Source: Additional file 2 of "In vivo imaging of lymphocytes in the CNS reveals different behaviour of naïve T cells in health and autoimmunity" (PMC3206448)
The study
The authors use two-photon microscopy in living anaesthetised mice and in brain slices to follow naïve CD4+ T cells and other T cell subsets in healthy tissue and in experimental autoimmune encephalomyelitis (EAE), a mouse model of multiple sclerosis.

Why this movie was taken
It is the healthy, non-inflamed condition. Naïve (CD4+ CD62L+ sorted) OT2 T cells, whose receptor recognises ovalbumin, were put directly on the exposed brain stem of a healthy living mouse, bypassing the blood-brain barrier, and filmed 30 min later. Red is tdRFP, carried by the transferred T cells; no other structure is labelled. The listed captions of files 1 and 2 appear swapped: this file's caption describes green (EGFP) cells in EAE, but the red cells and the text's citation fit the healthy mouse. Single panel, 11 frames; the printed clock runs from 0 to 10 min, about 1 min per frame. Scale bar 37 µm. Whether frames are projections is not stated.

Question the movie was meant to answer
How do naïve T cells behave when placed on the brain stem of a healthy mouse?

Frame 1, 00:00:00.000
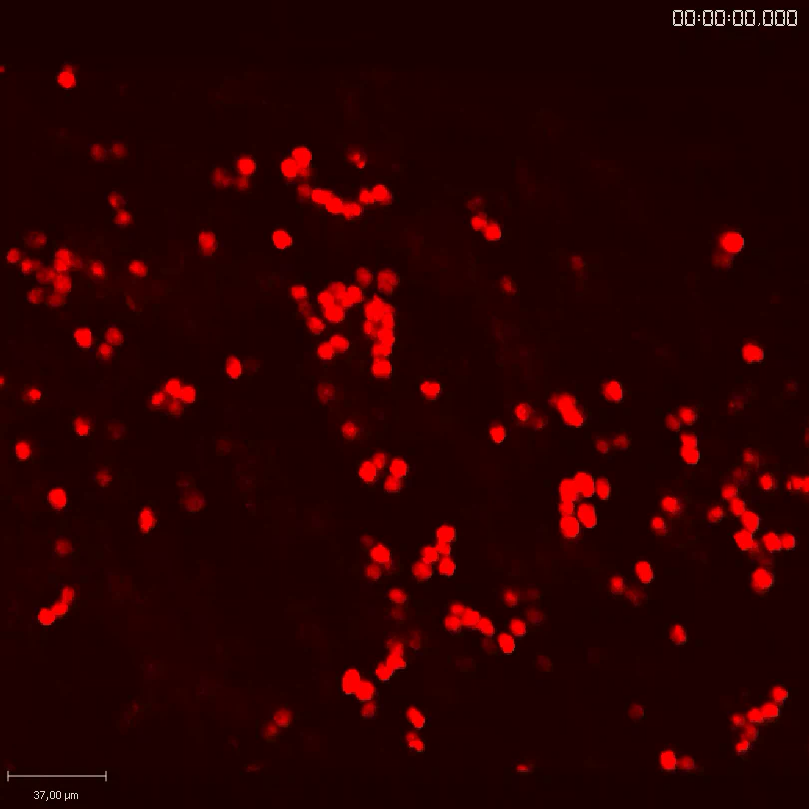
These are naïve OT2 CD4+ T cells resting on or in the brain stem of a healthy mouse, half an hour after being placed there. Their tdRFP fills the cell body, while the neurons, glia, meninges and vessels around them are unlabelled. Naïve T cells normally circulate between blood and lymph nodes, where they crawl over a stromal network guided by chemokines such as CCL21 and scan dendritic cells for antigen. They rarely enter healthy brain, and here the receptor's target, ovalbumin, is presumably absent. Direct application bypasses the blood-brain barrier, so the experiment asks whether uninflamed CNS tissue itself supports, guides or arrests their movement.

At this moment most cells are compact and round, about 6–7 µm across, as expected for small resting lymphocytes, and few show the elongated, polarised shape of a crawling T cell. A few are slightly oval, but shape alone does not settle whether they migrate. The cells lie singly, in clumps and in short chains. This patchiness could reflect how the suspension settled, cell-to-cell adhesion, or unseen tissue borders, and it is not evidence of antigen recognition. The dimmer cells probably lie outside the focal plane or carry less tdRFP, so depth within the tissue remains uncertain.

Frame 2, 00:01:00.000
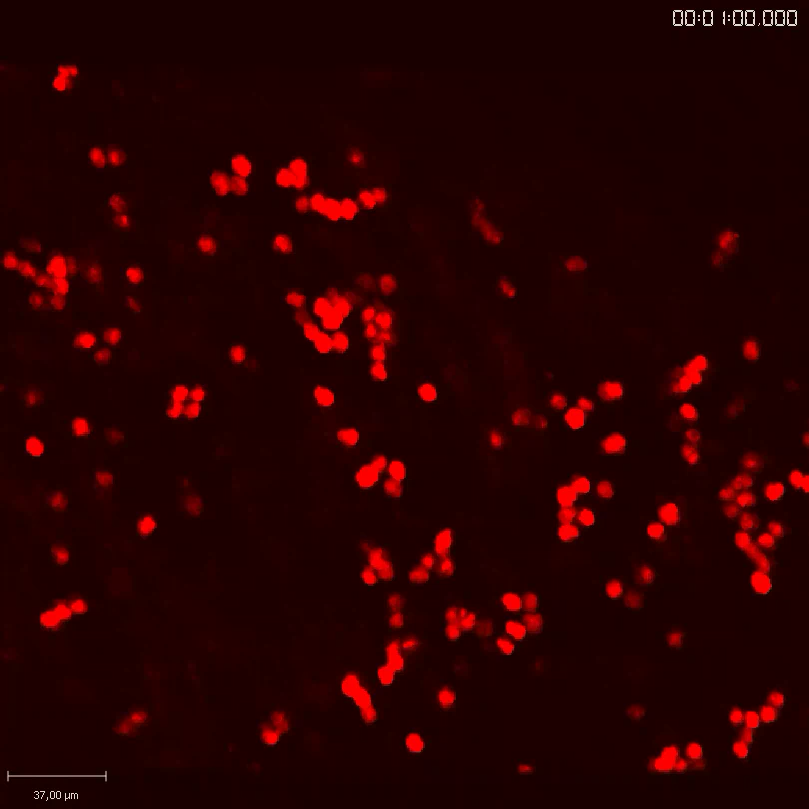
Most naïve T cells stay almost where they were. Chains and clumps keep their arrangement, and many cells shift together by only 1–2 µm, which fits tissue drift with breathing or pulse better than crawling. A few solitary cells move about 4–5 µm in directions their neighbours do not share, so limited individual movement is possible. In lymph nodes, naïve T cells typically cover about 10 µm in a minute (PMC4865483); here, probably, no comparable stroma supports such crawling.

Other cells change place or visibility too abruptly to track. A small clump appears near the right-hand groups where no cells were visible, more cells gather at the field's lower edge beside the lower-right group, and an isolated cell appears beside the lower central chain, some 13 µm up and to the right of where one of two bottom cells lay. They may have crawled in, entered from another depth, or been carried by fluid on the exposed surface. Several cells brighten or dim in place, which suggests a shift in depth rather than altered tdRFP. Shapes remain mostly round, with a few elongated profiles that could be polarised cells or overlapping neighbours.

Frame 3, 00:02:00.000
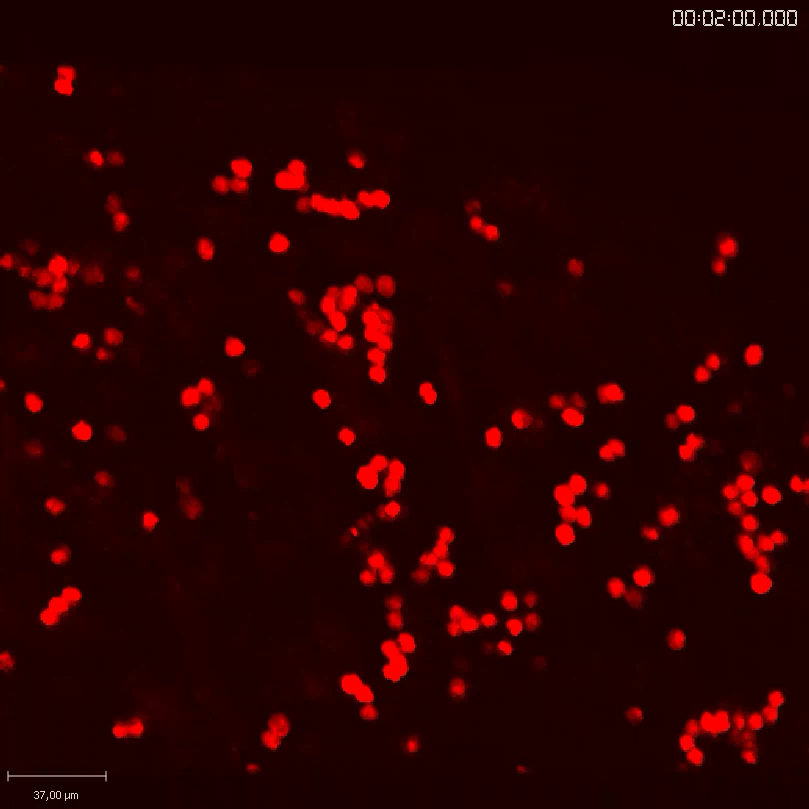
Most naïve T cells remain in place for a second minute, still round and within about 1–3 µm of their earlier positions. The horizontal upper chain and many solitary cells persist, so the population as a whole does not take up sustained crawling.

The exceptions are several groups and a few single cells, and they share a heading. In the lower right corner a clump that was at the field's edge seems to shift about 14 µm up and to the right, coming up against the resident group, which barely moves. The small clump near the right-hand groups is now a separate pair about 7 µm farther right, the left-hand group of four slides about 5 µm right and shows three bright cells, and a solitary cell below the central groups moves roughly 5 µm up and to the right. A joint move like this fits weakly attached cells being pushed by fluid better than independent migration; at one frame per minute, cells exchanged between depths could look the same.

Below the centre, a slanting row of faint fragments leads up to a new round cell, as if a cell tumbled over the surface while the scan was running and then lodged. The compact central cluster opens into a looser one. At the left edge one cell brightens as its neighbour dims, which even a small focal shift could produce if they lie at different depths.

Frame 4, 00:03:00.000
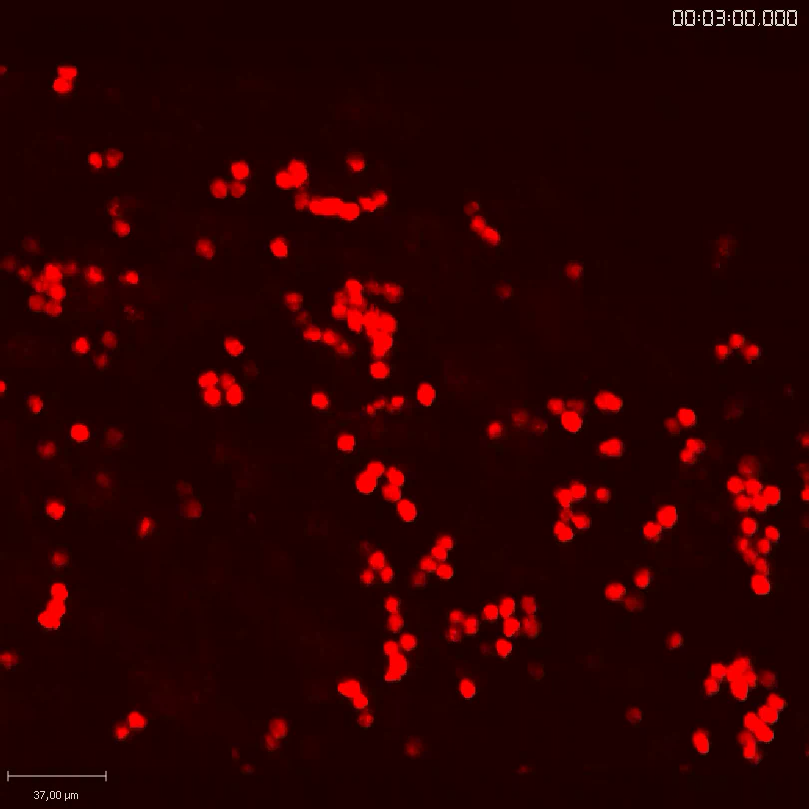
Most naïve T cells again hold their places: solitary cells and the horizontal upper chain stay within about 1–3 µm and remain round, so the tissue still gives no sign of driving sustained crawling.

What changes is again mostly in groups, and mostly toward the upper right. The travelling lower-right clump jumps a further 23 µm or so and now sits as a tight cluster above the resident group, which has hardly moved; one cell seems to be left behind. The left-hand group, four bright cells again, slides about 9 µm the same way, and the pair near the right-hand groups moves about 12 µm until it touches a stationary cell. Cells that keep together while covering such distances fit loosely attached clumps pushed by fluid better than active migration, though a shared guiding cue is not excluded and individual cells cannot be traced across the gap.

A chain at lower left swings its upper end about 5 µm as its lower end stays put, as if tethered there. The central cluster has partly closed up, so its opening was not a lasting dispersal. The uppermost right-hand pair fades almost completely, probably by leaving the focal plane. The earlier row of fragments has gone and the cell at its end remains; a new ragged row below the central cluster points at a solitary cell, and could be another cell moving during the scan.

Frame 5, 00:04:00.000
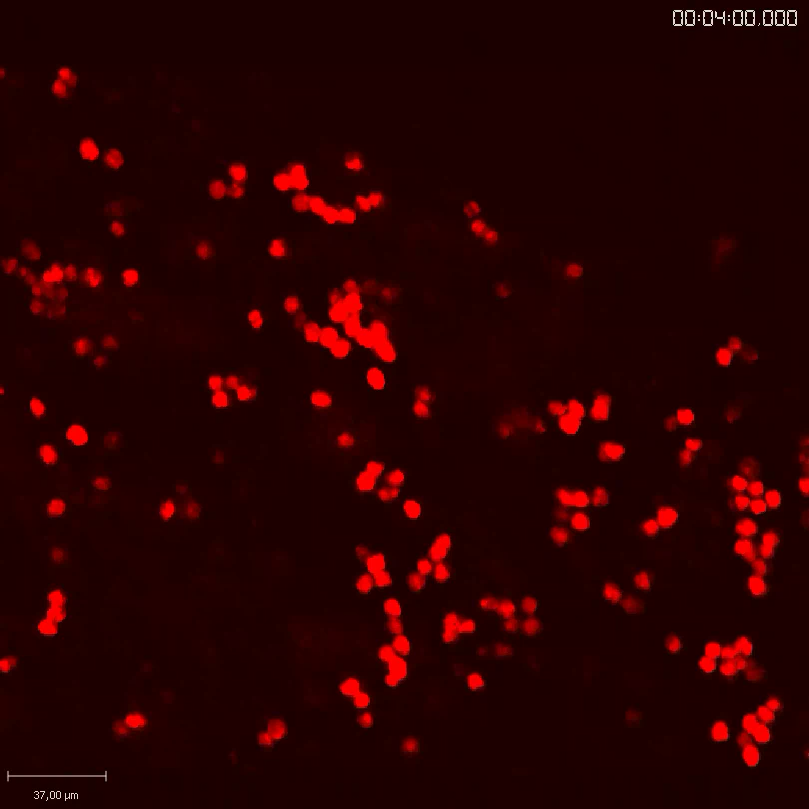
Most naïve T cells stay round and within about 1–3 µm of their earlier positions, so the healthy tissue still elicits no general crawling. A few solitary cells now look more mobile. At mid-left, a slightly elongated cell is replaced by one about 10 µm away along its long axis, while its neighbours hardly move. Near the left-hand group of four, another cell seems to jump about 13 µm, and one in the lower right corner shifts about 8 µm.

If these are the same cells, the first two match the usual pace of naïve T cells in lymph nodes, so intrinsic motility in a minority is possible. However, all three head toward the upper right, the heading of the clumps that travelled in the last two minutes, and fluid carrying loosely held cells could do that too.

The travelling lower-right clump loosens but stays together, rising about 7 µm while the resident group beneath it stays. The left-hand group drifts only about 3 µm now. The faint fragments below the central cluster are gone, and the solitary cell they pointed at has a new neighbour touching it, which fits a cell that was in motion and has now lodged. The central cluster's lower arm fills in and brightens.

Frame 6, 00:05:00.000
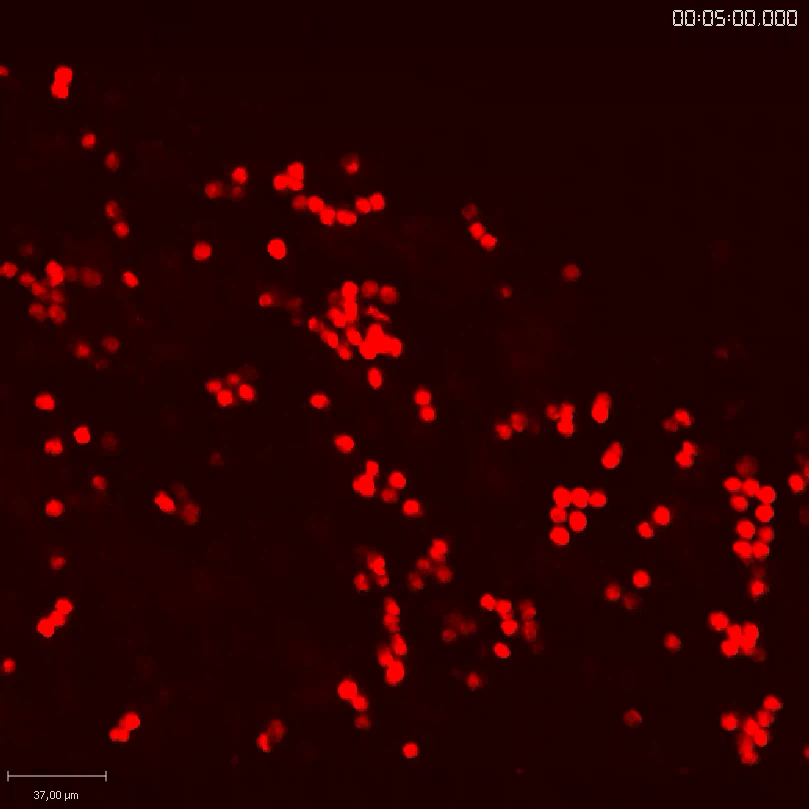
Most naïve T cells remain round and settled, so healthy brain stem still elicits no sustained, population-wide crawling. At mid-left, three cells shift only about 2–4 µm, all roughly in the same direction, while a cell just below stays put. That weakens the case for independent motility there and favours local drift. One solitary cell left of the central cluster, apparently the one that jumped a minute ago, moves about 8 µm farther up and to the right, so a motile minority remains possible.

Joint displacement is clearer in the groups. The travelling lower-right clump rises another 6–9 µm while a single cell beside it hardly moves, and the lower-left chain swings its upper end about 4 µm around a fixed lower end, again as if tethered. The left-hand group of four has stopped.

Depth changes explain much else: a right-of-centre group keeps its arrangement while its dim members brighten, and the upper-right trio, still visible a minute ago, fades almost completely. The central cluster rearranges without dispersing.

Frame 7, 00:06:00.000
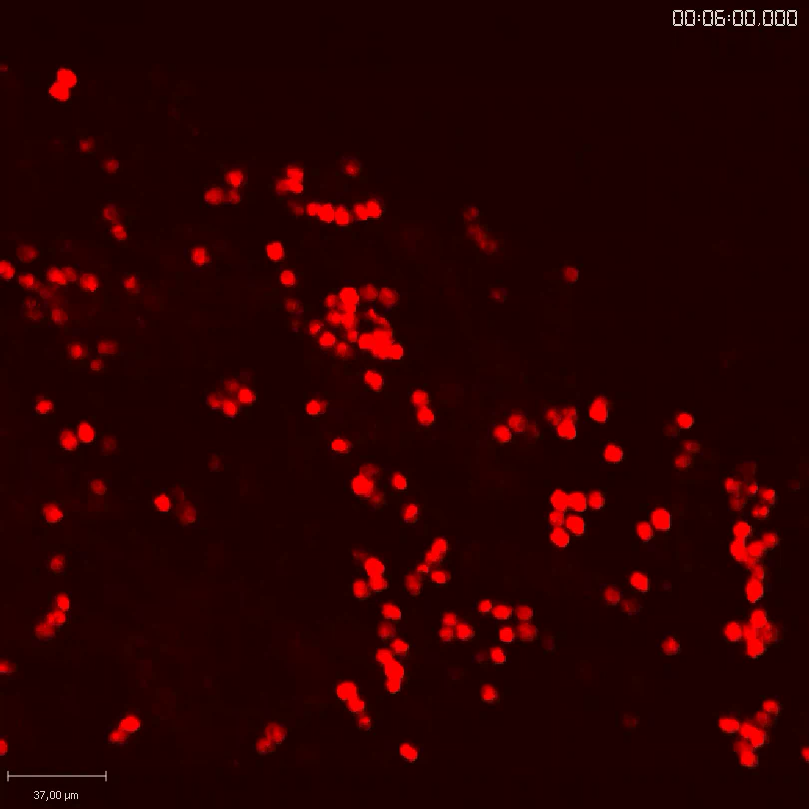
Most naïve T cells remain round and stationary, sharing only a 1 µm or so shift, so healthy brain stem still prompts no general crawling. A few cells do travel. The solitary cell left of the central cluster moves another 11 µm up and to the right, coming to lie near cells above the cluster. If it is one cell, it has covered about 32 µm in three minutes, the pace of a naïve T cell in a lymph node, while its neighbours shift slightly the other way. At mid-left, a cell closes about 5–6 µm rightward on a nearly fixed neighbour, and near the bottom centre another moves about 7 µm down and to the right.

That persistence would suit intrinsic crawling. However, the travelling right-hand clump also moves about 6 µm to the right this minute, still as a body, so all the movers have a rightward component. Independent headings are therefore not demonstrated, and local flow acting on weakly held cells remains a good explanation; one downward step among them suggests that any flow is uneven.

At far right, the upper part of the tall group dims, and a faint trio at lower centre becomes distinct. Such changes fit shifts in depth.

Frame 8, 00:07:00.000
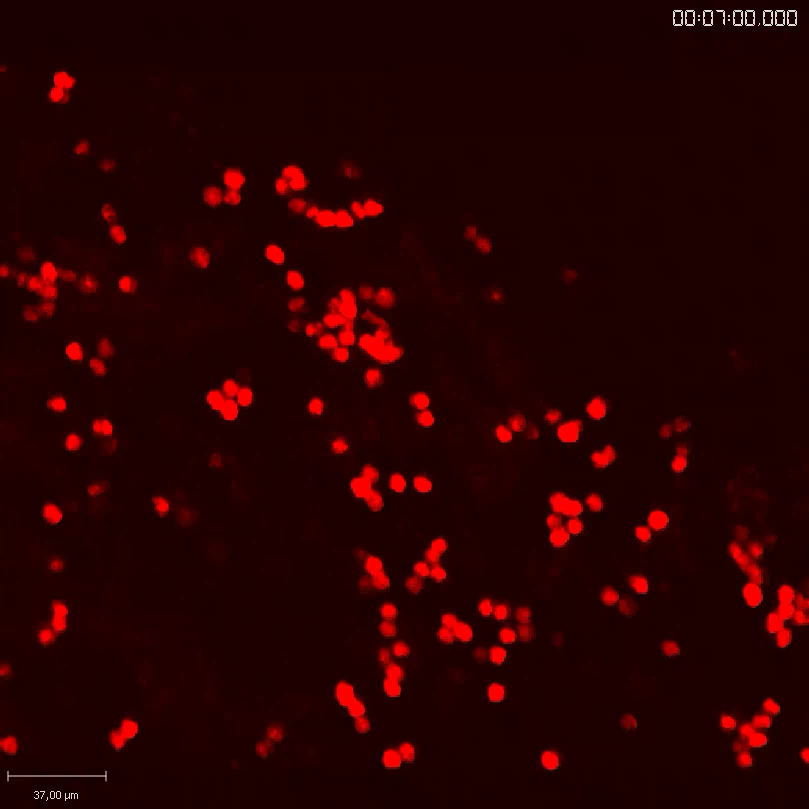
Most naïve T cells stay round and within about 1–3 µm of their earlier positions, so the uninflamed tissue still shows no sign of driving general crawling. The largest change is collective: at far right, the clump that has been working its way up from the lower right shifts about 15 µm sideways and slightly up with its members still together, while the group just above it, the lower-right corner group and a nearby single cell hardly move. It has travelled roughly 55 µm in five minutes. Fluid or local tissue movement pushing loosely attached cells explains this better than coordinated migration. The upper cells there fade almost completely, probably by leaving the focal plane.

A motile minority remains possible. Below the central cluster, a cell that had rested for about three minutes sets off, moving about 11 µm up and slightly right beside a fixed neighbour, and two mid-left cells shift some 5–7 µm to the right. That separates the pair that drew together a minute ago. These moves share the clump's general heading. The earlier fast cell left of the central cluster shifts only about 3 µm and appears to have stopped near other cells, which weakens the case for steady crawling. New bright cells near the bottom cannot be traced to a source.

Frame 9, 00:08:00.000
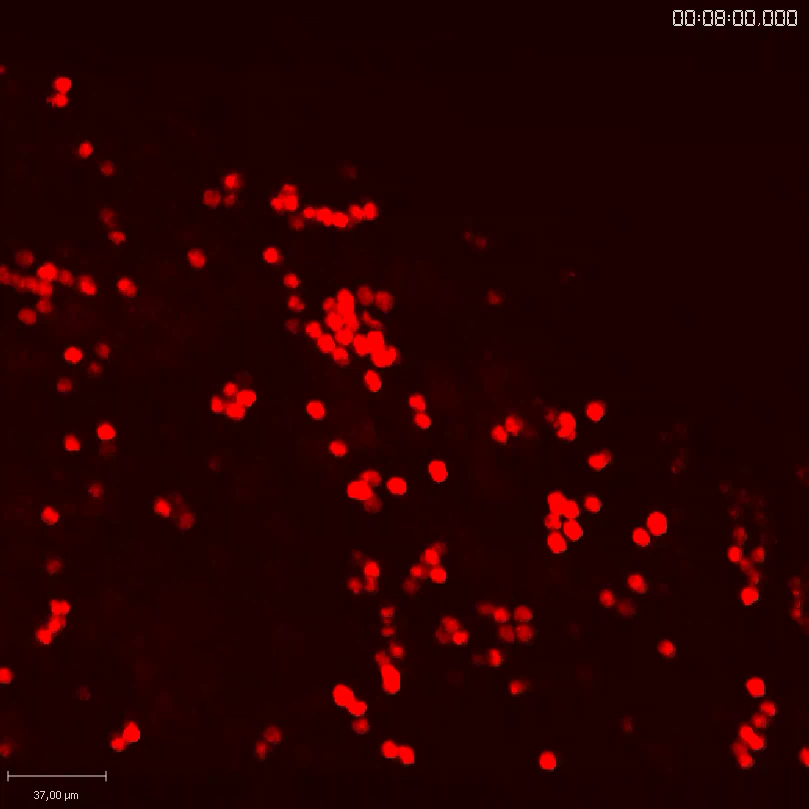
Most naïve T cells remain round and share only a shift of about 1 µm, so healthy brain stem still does not induce general crawling. Two solitary cells appear to continue earlier moves. The one that set off a minute ago below the central cluster goes another 8 µm up and to the right while its neighbour holds, and one near the bottom centre, which has been stepping rightward for several minutes, moves about 7 µm and dims. At mid-left another rises about 7 µm, after moving right a minute ago. Persistence over successive steps keeps a motile minority possible. However, all go up or to the right, as the travelling clump did, so weak local flow could also explain them.

That clump is now almost gone, leaving faint fragments at the field edge toward which it was heading; it has probably left the field, perhaps partly by losing focus. Small groups farther up that side also fade, while the tall group's lower cells stay put, and loss from the focal plane probably explains those. A bright cell above the lower-right group could be one that left its left side, about 17 µm away, or a new arrival from another depth.

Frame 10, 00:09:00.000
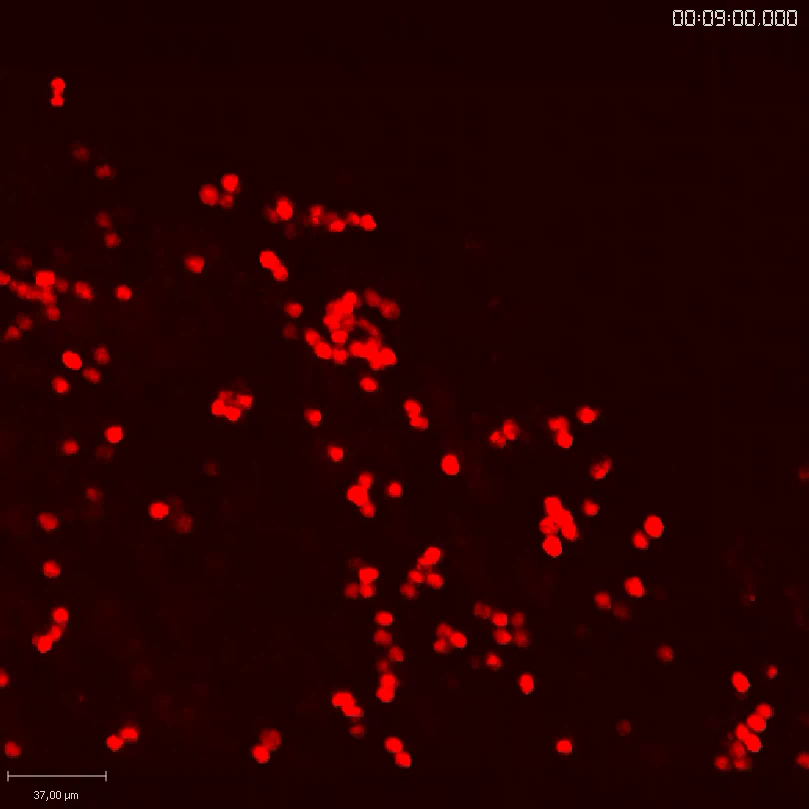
Most naïve T cells stay round and share a drift of about 2 µm down and to the left, so healthy brain stem still induces no general crawling. Against that drift, the cell right of the lower-central trio makes a third successive step, about 5 µm up and to the right. The bottom-centre cell moves another 4 µm to the right, and one near the bottom apparently goes 8 µm up and to the right. Repeated steps modestly support intrinsic motility, but the heading is again the one most movers have shared, including clumps that moved as a body.

Another cell, between the upper chain and central cluster, seems to move 5 µm up and to the left until it touches a neighbour; it is probably the earlier fast cell, which had been at rest. That opposing direction is an exception that a single uniform current would not produce, although uneven local flow remains possible.

The tall far-right group now vanishes too, along with fainter cells above it, while the upper chain partly dims. Fading across separate groups favours a depth shift, perhaps from tissue tilt, over fluid carrying them off. The lower-right group persists but rearranges, and the central cluster opens slightly without dispersing.

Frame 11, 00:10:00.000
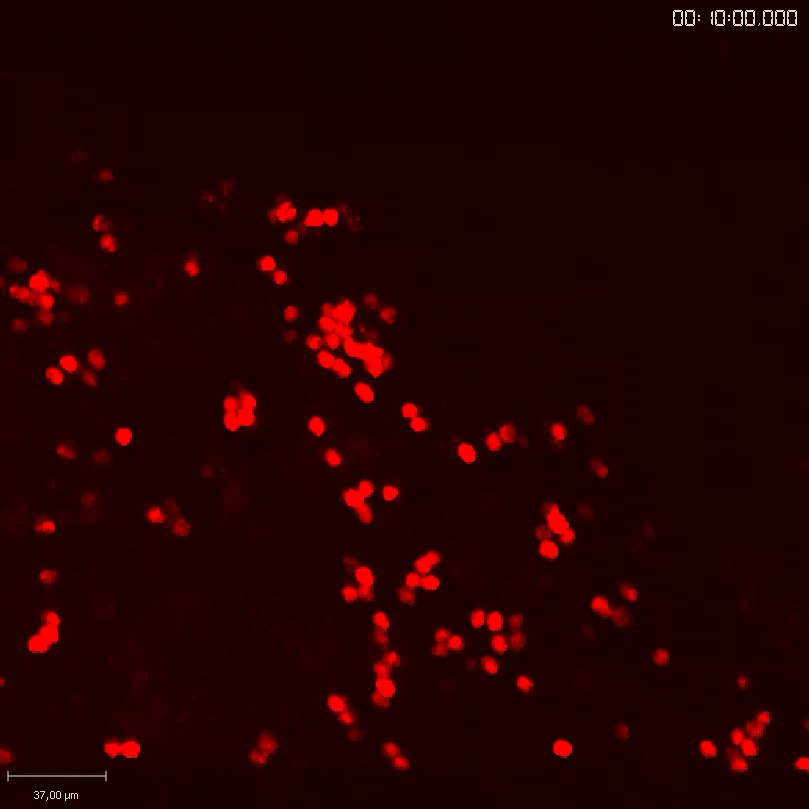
Most naïve T cells remain settled through the final minute, sharing another drift of about 2 µm down and to the left. The clearest mover is the solitary cell right of the lower-central trio, apparently the one that set off after 6 min. It moves about 7 µm up and to the right, against the drift, its fourth successive step, for about 30 µm in all. A mid-left cell also continues rightward by 3–4 µm. Such persistence is compatible with intrinsic motility, but the traveller is a compact oval not aligned with its path, and its heading is the one shared by the clumps, so neither shape nor direction separates crawling from being carried. One lower-right cell may have moved about 8 µm up and to the left.

The left-hand group of four tightens and shifts 3–4 µm, mostly to the right, and the central cluster rearranges without dispersing. Cells fade or vanish together along the upper and right-hand margin, supporting a depth shift rather than death or departure.

Over ten minutes, healthy brain stem thus elicits no widespread crawling; probably it offers too little of the stromal and chemokine support found in lymph nodes, which this movie does not test.

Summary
Naïve T cells in lymph nodes crawl on chemokine-bearing stroma at about 10 µm per minute while searching for antigen (PMC4865483). Healthy brain stem presumably offers no ovalbumin and probably little comparable stroma. Across ten minutes, most tdRFP-carrying cells stay compact, round and in place, keeping their chains and clumps while sharing a slow drift that totals about 10 µm.

A minority of cells is displaced, singly or in groups. The left-hand group of four slides about 17 µm between 0 and 3 min. A lower-right clump travels as a body past a resident group, covering roughly 55 µm between 2 and 7 min before reaching the field edge. Three solitary cells stand out: one left of the central cluster covers about 32 µm from 3 to 6 min and then stops; one below the central cluster rests from 3 to 6 min, then covers about 30 µm by 10 min; and one near the bottom centre steps about 30 µm rightward from 1 to 9 min.

From 8 to 10 min, cells along the upper and right-hand margin fade together, probably because tissue tilt or drift carries them out of focus.

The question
Naïve T cells placed on healthy brain stem mostly remain settled, with no widespread crawling. The few that do move share a heading: about three-quarters of isolated steps longer than 5 µm point to the upper right, and the intact clumps go much the same way. Bodily transport of clumps makes fluid pushing weakly attached cells the simplest explanation. Lone cells reach 4–11 µm per minute, so intrinsic motility, or a response to a shared cue, is not excluded in them.

The movie answers the question partly. One-minute spacing makes identities uncertain, depth changes hide cells, and neither tissue depth, fluid flow nor cell viability is shown. In the paper's companion EAE movie more than half of the T cells are clearly elongated, against fewer than one in ten here, but that movie uses other cells and settings. This movie alone cannot say why most cells stay put.

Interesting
First, the movers' common heading, shared by single cells and multicellular clumps (1–10 min), suggests transport over the exposed surface. Rows of fragments ending at or near newly arrived cells (2–4 min) fit cells tumbling during a scan. Confidence is moderate; at 9 min one cell moves the opposite way. Co-transferred inert beads and faster volumetric imaging would separate flow from crawling.

Second, the single movers stop and start: one halts near other cells at 6–7 min as another sets off after three minutes' rest. This could be cells dislodged and caught again, or intermittent crawling. Confidence in the movement is fairly high, in the cause low. Pertussis toxin, which slows T cells in lymph nodes by 40–50% (PMC4865483), would show whether Gαi signalling is needed.

Third, lower-left chain cells appear anchored at one end while the other swings (3 and 5 min). This could reflect attachment to vessels, matrix or each other. Confidence is low. Second-harmonic imaging of collagen with vascular dye, and blocking LFA-1, could reveal the anchor.

